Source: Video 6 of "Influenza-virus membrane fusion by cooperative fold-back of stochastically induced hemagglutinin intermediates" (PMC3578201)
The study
The authors film single influenza virus particles on an artificial, glass-supported lipid bilayer in a flow cell, lower the pH, and test how mutations in the viral fusion protein hemagglutinin (HA) affect particle behaviour. No cells are present.

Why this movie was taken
It shows one of several HA variants filmed at pH 5.5 for comparison. These recombinant A/Udorn/72 particles carry serine-to-glycine at position 4 of HA2 (S4G), in the fusion peptide; glycine is the residue found in other strains. Particles carry the lipid dye R18 at a quenching concentration; its fluorescence rises if the dye dilutes into another membrane. The bilayer contains the receptor ganglioside GD1a and is labelled with pH-sensitive fluorescein, used to time the pH drop. Both dyes are excited together and imaged on one camera; single greyscale panel. Low-pH buffer flows constantly, 23 °C. The movie runs from the pH drop (0 s) to 180 s; 91 frames, so about 2 s apart; playback 20× real rate. Illuminated area about 160 µm across; no scale bar.

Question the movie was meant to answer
After the pH drop, do the particles move under flow, and does their fluorescence change, when and where?

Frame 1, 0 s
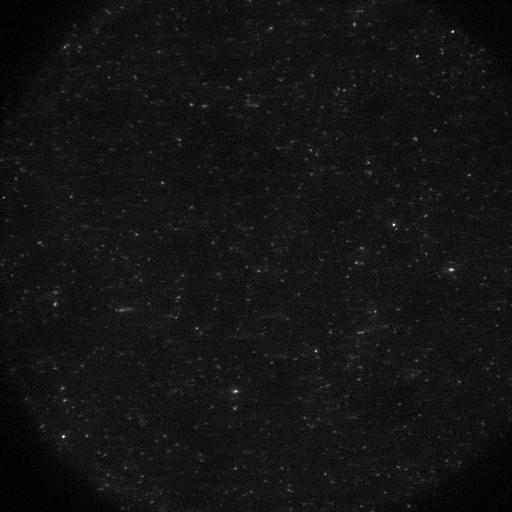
Single influenza particles sit on a fluid artificial membrane, held by hemagglutinin (HA) trimers whose HA1 heads bind the sialic acids of GD1a. Each contact is weak and the ganglioside can diffuse, so a bound particle can be dragged or rolled by flow. From other work, low pH loosens the HA1 heads and frees the HA2 fusion peptide from its pocket near the trimer's base. HA2 then extends, inserts the peptide into the target membrane, and several neighbouring trimers fold back together to merge the outer leaflets (hemifusion). S4G alters the peptide itself, so it could change how readily the peptide leaves its pocket or how well it grips the membrane. Arrest of moving particles would suggest insertion; an R18 flash would report lipid mixing, though not pore opening.

At this moment the particles are docked but appear largely unfused: hundreds are faint points, as expected for self-quenched R18, and no spreading dye cloud is clear. Many are round and compact, while others are streaked along one shared axis, probably because flow carried them during the exposure; clusters or elongated virions could account for a few. The diffuse glow is probably residual bilayer fluorescein, but one frame cannot show its pH-driven dimming.

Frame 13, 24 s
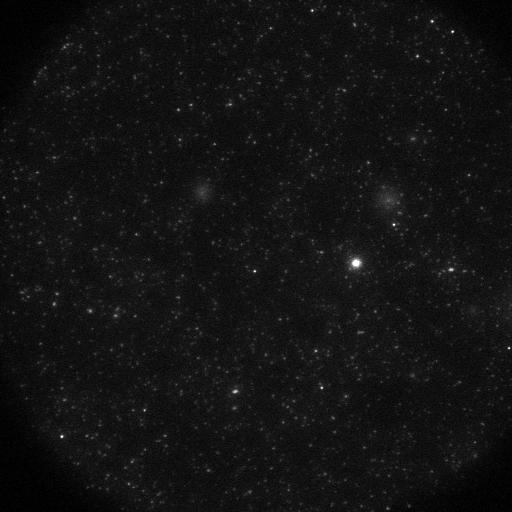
Low pH has first stopped the particles and only then started lipid mixing. The streaks thin out by 4 s and are nearly gone by 8–12 s, leaving sharp points that hold their positions under continued flow. This supports the earlier reading that the streaks were moving virions. HA probably opened in many particles within seconds and inserted fusion peptides, replacing sliding GD1a contacts with firmer anchors; the movie shows arrest, not insertion itself.

Hemifusion follows in only a few particles. One flares by 20 s as its R18 dequenches, then dims and broadens by 24 s as dye diffuses through the bilayer; spreading a few micrometres in about 4 s fits lipid diffusion. By 24 s another is compact and intense, so it has probably just merged, while another is already a soft cloud. A glow at the field margin from about 12 s may be an earlier event. Most arrested particles remain dim, probably waiting for enough neighbouring HAs to fold back together.

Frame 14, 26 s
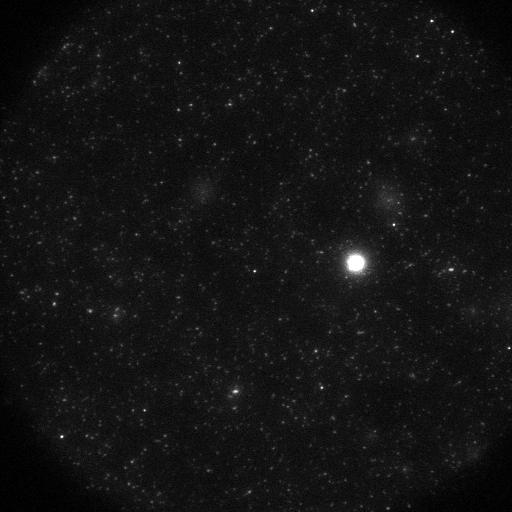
The merging particle is still releasing R18, and dequenching is outpacing dilution. The particle that was compact at 24 s is now far brighter, with a roughly 6 µm core and a surrounding halo. If already dequenched dye were only spreading, the centre should dim as it widened, so this supports the reading that lipid mixing had just begun. R18 is probably escaping through an HA-made hemifusion connection and becoming fluorescent as it thins out in the bilayer. The core is saturated, so its width overstates how far dye has travelled. The unusually large output suggests an aggregate or a long virion carrying extra dye, but this is a guess.

The two earlier clouds keep fading and broadening, as finite amounts of dye would. One cluster and one bright particle gain faint halos, possibly weak new events. Neighbouring virions hold their positions under flow and stay dim, so arrest persists while each particle hemifuses on its own schedule.

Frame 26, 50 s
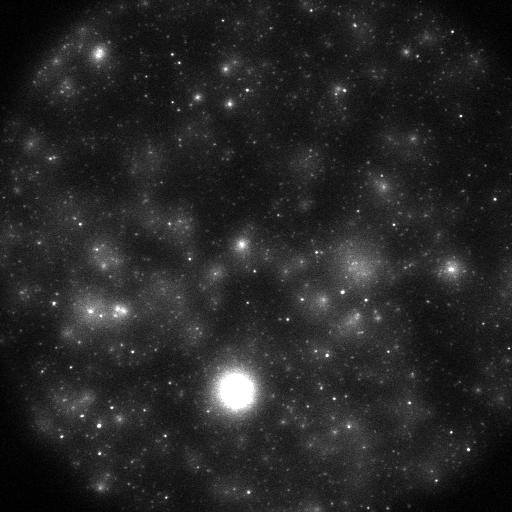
Hemifusion has turned from isolated flashes into an asynchronous burst. New R18 flares appear from about 30 s and become more frequent through 50 s, while arrest was largely complete by 8–12 s, so the slow step comes after capture. In other work it is each HA's release of its fusion peptide from the pocket; once enough neighbours have engaged the membrane, fold-back is fast (PMC4755761). Individual mergers here are quick too: most flares soften into clouds within about 4–8 s, and overlapping clouds raise the bilayer's glow.

The particle that flashed at 26 s loses its saturated core by about 32 s and is a faint cloud roughly 10 µm wide at half height by 50 s. It stays nearly round rather than swept downstream. The early spread of this and the 20 s flare gives about 0.5 µm² per second, as expected for lipid in a fluid bilayer.

The cluster's faint halo at 26 s was a real event: it flares at 30 s, spreads, then releases far more dye from 40–42 s. This suggests an aggregate whose members merge in turn.

A second kind of change is easy to miss. Bright compact points roughly double between 26 and 50 s, and most show no clear cloud. Some brighten where a dim anchored particle already sat, probably dequenching with little dye escape; others may be late arrivals. Many dim virions show no visible change.

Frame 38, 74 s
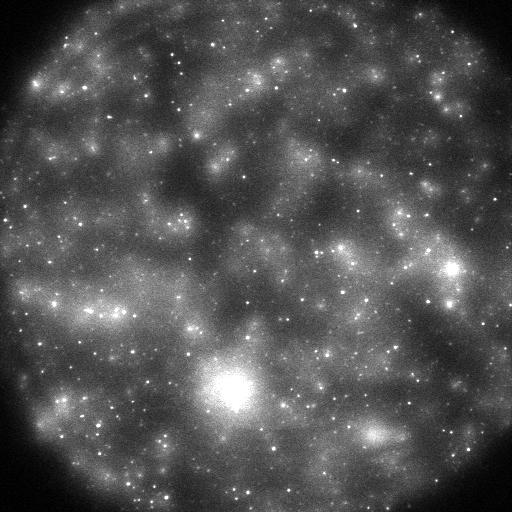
Hemifusion is now at its busiest, and the bilayer is filling with viral lipid dye. New flares are most frequent around 60–70 s, and from about 60 s the field brightens faster than at any earlier time. Residual fluorescein should stay dim in acid, so this rise mostly reports R18 released from virions. The clouds overlap into an uneven glow, with dark areas between them, probably because few particles have merged there and diffusion has not yet carried dye in.

One merger shows the fast step clearly: a compact flash at 66 s is larger at 70 s and a soft, lopsided cloud by 74 s. The large cluster behaves differently. Its halo widens past 20 µm, yet its saturated centre stays about 9 µm across from 54 s onward, so it is probably still supplying dye, although saturation hides the amount. On the opposite side of the field, a site that flared around 50–54 s brightens again to saturation at 72–74 s, probably a second virion merging.

Bright compact points also multiply, many in one step at a fixed position and without a resolvable cloud. Firm anchoring therefore leads to at least two visible outcomes, a spreading cloud or a persistent bright point; the latter is probably lipid mixing with little escape of dye. Other anchored virions stay dim.

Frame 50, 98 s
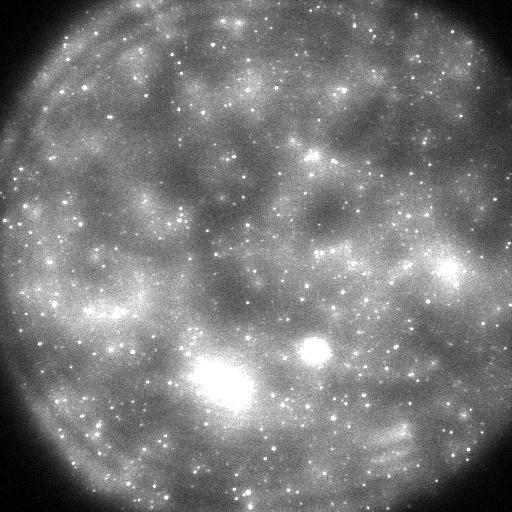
Hemifusion continues one particle at a time, but the burst is past its peak, and R18 from many mergers is blending into a shared pool in the bilayer. The general glow still rises from 74 to 98 s and dark gaps shrink, but it now rises only a little over half as fast and resolved flares become fewer. The brighter background hides some small flares and bleaching may take some dye, so the slowing is only approximate; it probably means that the virions quickest to assemble enough engaged HAs have already merged.

The large cluster keeps its saturated centre throughout. From 88–90 s a second source brightens about 10 µm to one side, saturates by 92–94 s and joins it, making the cloud elongated. That distance is too large for one compact aggregate, so a separate neighbouring virion or clump has probably merged. Nearby, a sharp point that has sat in place since the first seconds of acid swells at 94 s, is saturated by 96 s and is a disc nearly 10 µm wide by 98 s. It waited over 90 s after arrest, and its large output suggests an aggregate or long virion.

One cloud settles into parallel bands at about 80–84 s, from bilayer defects that channel dye or from illumination fringes. By 98 s about 280 bright compact points are fixed in the membrane, roughly four times as many as at 26 s, mostly without clouds of their own.

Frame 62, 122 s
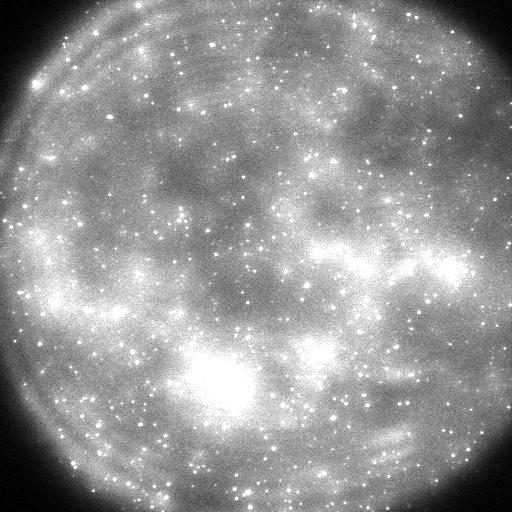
Hemifusion is still recruiting virions nearly two minutes into acid, although at about half its peak rate, so the rising glow is not just old dye spreading. Near the field centre, a row of weak spots brightens from about 106 s and by 118–122 s forms an R18 band joined to an older cloud. Separate flares appear beside it around 110 s and soften within about 4–8 s. At the field margin, a flare lights up at 120 s and peaks at 122 s where earlier flares occurred near 56 and 76 s, so several virions, or a clump, have probably merged there in turn.

The disc that erupted by 98 s shows one large release running out: it grows until about 102–106 s, then loses its sharp edge and is a patchy cloud by 118–122 s. Its slower fading probably reflects a bigger dye load. The large cluster stays saturated, so its sources are probably still feeding dye.

Dark gaps persist partly because lipid at the speed seen in the early clouds should travel only about 7 µm in this interval. Many sharp points there and elsewhere keep their positions under flow, anchored without resolvable clouds.

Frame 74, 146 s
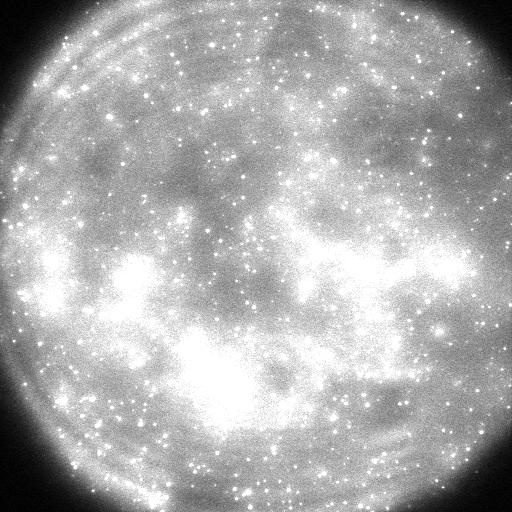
Hemifusion is still starting in virions that have spent more than two minutes in acid, though resolved new events are now sparse, and several dye-rich sites fire close together in time. One sharp point beside the central R18 band, fixed and compact for more than 40 s, stays put until 134–136 s, swells into a saturated spot at 138 s, and by 146 s is a lopsided patch about 8 µm long that has engulfed a neighbouring point. Anchoring was therefore already in place, and merging was the delayed step. Toward the opposite margin, two sites brighten from about 134 s and broaden into saturated clouds, probably as aggregates release dye. A fresh flare appears at 144–146 s, whereas the margin flare seen at 122 s faded within 4–8 s.

The large cluster's saturated area keeps expanding, and the shared R18 pool brightens. A pocket under 10 µm wide beside that cluster looks dark against it, but it too is brightening and is only modestly dimmer than most of its surroundings. Dye therefore probably reaches it, with slow filling, less bilayer or uneven illumination explaining the lag. Many other points remain anchored without clouds.

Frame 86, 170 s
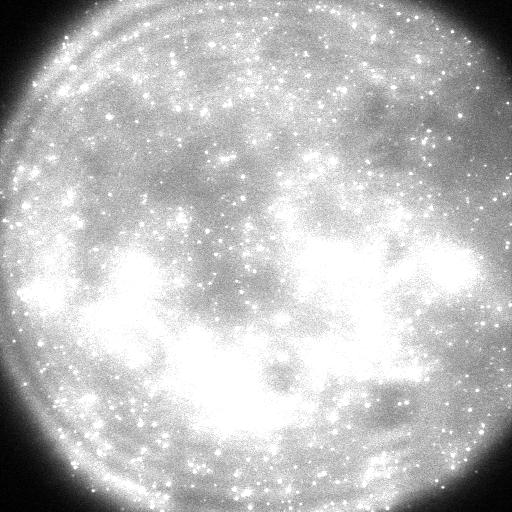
Hemifusion is still recruiting long-arrested virions almost three minutes into acid. On the quieter side of the bilayer, a sharp point fixed since at least 144 s gains a faint halo and then disappears between 154 and 158 s. It probably emptied its R18 into the bilayer, although so weak a halo does not rule out detachment. A separate compact flash follows at 160 s about 2.5 µm away, softens by 162 s and has largely faded by 164 s, so a second virion probably merged there. Another pair of flares at 160–162 s softens by 170 s, while a row of anchored points begins to swell at 170 s. The flare that appeared at 146 s was gone by 150 s, but its site lights again at 154 s, as expected if another virion there merged.

The large clouds widen and join into an almost continuous saturated band, so individual mergers within it can no longer be counted. The central cloud keeps a straight lower edge, and the dim rectangle beyond it was already dim in the first seconds, before R18 was released. The border is therefore a feature of the bilayer or the illumination, not of the fusion events. The small pocket beside the cluster continues to brighten slightly. Many other virions hold position under flow without resolvable clouds.

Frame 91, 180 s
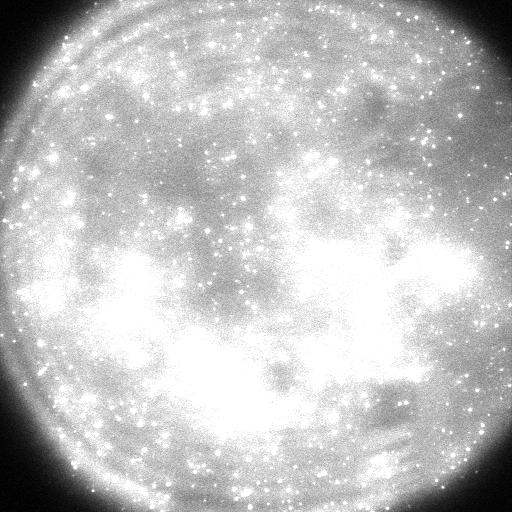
Hemifusion is still asynchronous when the movie ends, three minutes into acid, but resolvable new events are now few. On the quieter side of the bilayer, near the margin, one site brightens to a compact R18 flash at 174 s, softens into a small cloud by 176 s and fades into the shared pool by 180 s. Dye escape therefore remains as quick as in the earliest mergers, and the wait beforehand is what varies. From other work, that wait is for neighbouring HAs to release their fusion peptides one by one (PMC4755761).

The row of points that seemed to swell at 170 s did not develop: its glow recedes within a few seconds and the points remain, so at most a small release occurred. The marginal cloud opposite the main band softens and spreads, as expected when supply falls. The straight cloud edge persists.

Many S4G virions still hold position under flow without resolvable clouds. Capture was early and widespread, while spreading of dye was late and incomplete. The study's wild-type Udorn movie at the same pH provides a contrast: its first clear flares come within about 5–6 s and are most frequent at 10–20 s, against about 20 s and 50–70 s here. Glycine at this position therefore probably slows the steps leading to lipid mixing, perhaps by holding the fusion peptide more firmly in its pocket.

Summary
HA trimers first tether virions to GD1a, then, as known from other work, low pH frees their fusion peptides to grip the membrane and neighbouring trimers fold back together to merge outer leaflets (PMC4755761). At 0 s many S4G virions are streaked along one axis, probably moving with flow, and R18 is largely quenched. The streaks are nearly gone by 8–12 s while fixed sharp points increase from about 670 to 970, so most particles were probably captured rather than washed away, consistent with peptide insertion. Lipid mixing lags: a few R18 flashes appear by 20–26 s, flares are most frequent at about 50–70 s, then slow, and new events continue to 174 s. Small mergers usually soften within 4–8 s, so the variable step is the wait beforehand, probably for enough HAs to release their peptides. A second response is compact: bright fixed points increase about fourfold from 26 to 98 s, mostly without clouds. Dye-rich sites release for much longer and join by 170 s.

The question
Largely answered. Most moving virions stop early: streaks at 0 s give way to fixed points by 8–12 s, and many remain fixed under flow through 180 s. Fluorescence changes later and one particle at a time: the 26 s frame shows an intense merger beside two fading clouds, 98 s shows overlapping clouds, and 146–180 s show sparse new merging and a shared R18 pool. Changes begin at individual anchored particles or clusters, then spread or stay compact. Arrest only implies peptide insertion, and R18 reports lipid mixing, not pore opening. Against the study's wild-type Udorn movie, where flares start at about 5–6 s and are most frequent at 10–20 s, S4G is several times slower. In X31, replacing the glycine with serine makes release faster, which points the same way. These are single fields; background and saturation prevent a complete event count.

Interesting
1. Some sites release dye repeatedly: the large cluster at 30 and 40–42 s, and a margin site near 56, 76 and 120 s. A source beside the cluster at 90 s was about 10 µm away, so it was probably a separate particle. Members may merge independently, or one merger may promote the next. Repeated release is fairly certain, cooperation is a guess. Sparse two-colour virions, with waiting times compared between singles and clusters, would test this.

2. Many fixed points brighten in one step and stay compact for tens of seconds. About 60% of these steps occur where a dim particle already sat, and only about a quarter have a detectable halo. They are commonest at about 60–80 s, but at 10–20 s in the wild-type Udorn movie, so they probably follow HA activation. They could be merged virions with restricted dye flow, merging between particles, or late arrivals. Confidence is moderate. Lipid and content dyes, plus bleaching single points to test exchange with the bilayer, would separate these.

3. The central cloud has a straight edge beside a rectangle that was already dim in the first seconds, before dye release. This could be a bilayer defect or uneven illumination; the parallel bands have the same ambiguity. A small pocket beside the cluster only looks dark, since it brightens about tenfold in signal with its surroundings. Imaging an independent lipid dye and bleaching across the edge before acidification would test this.

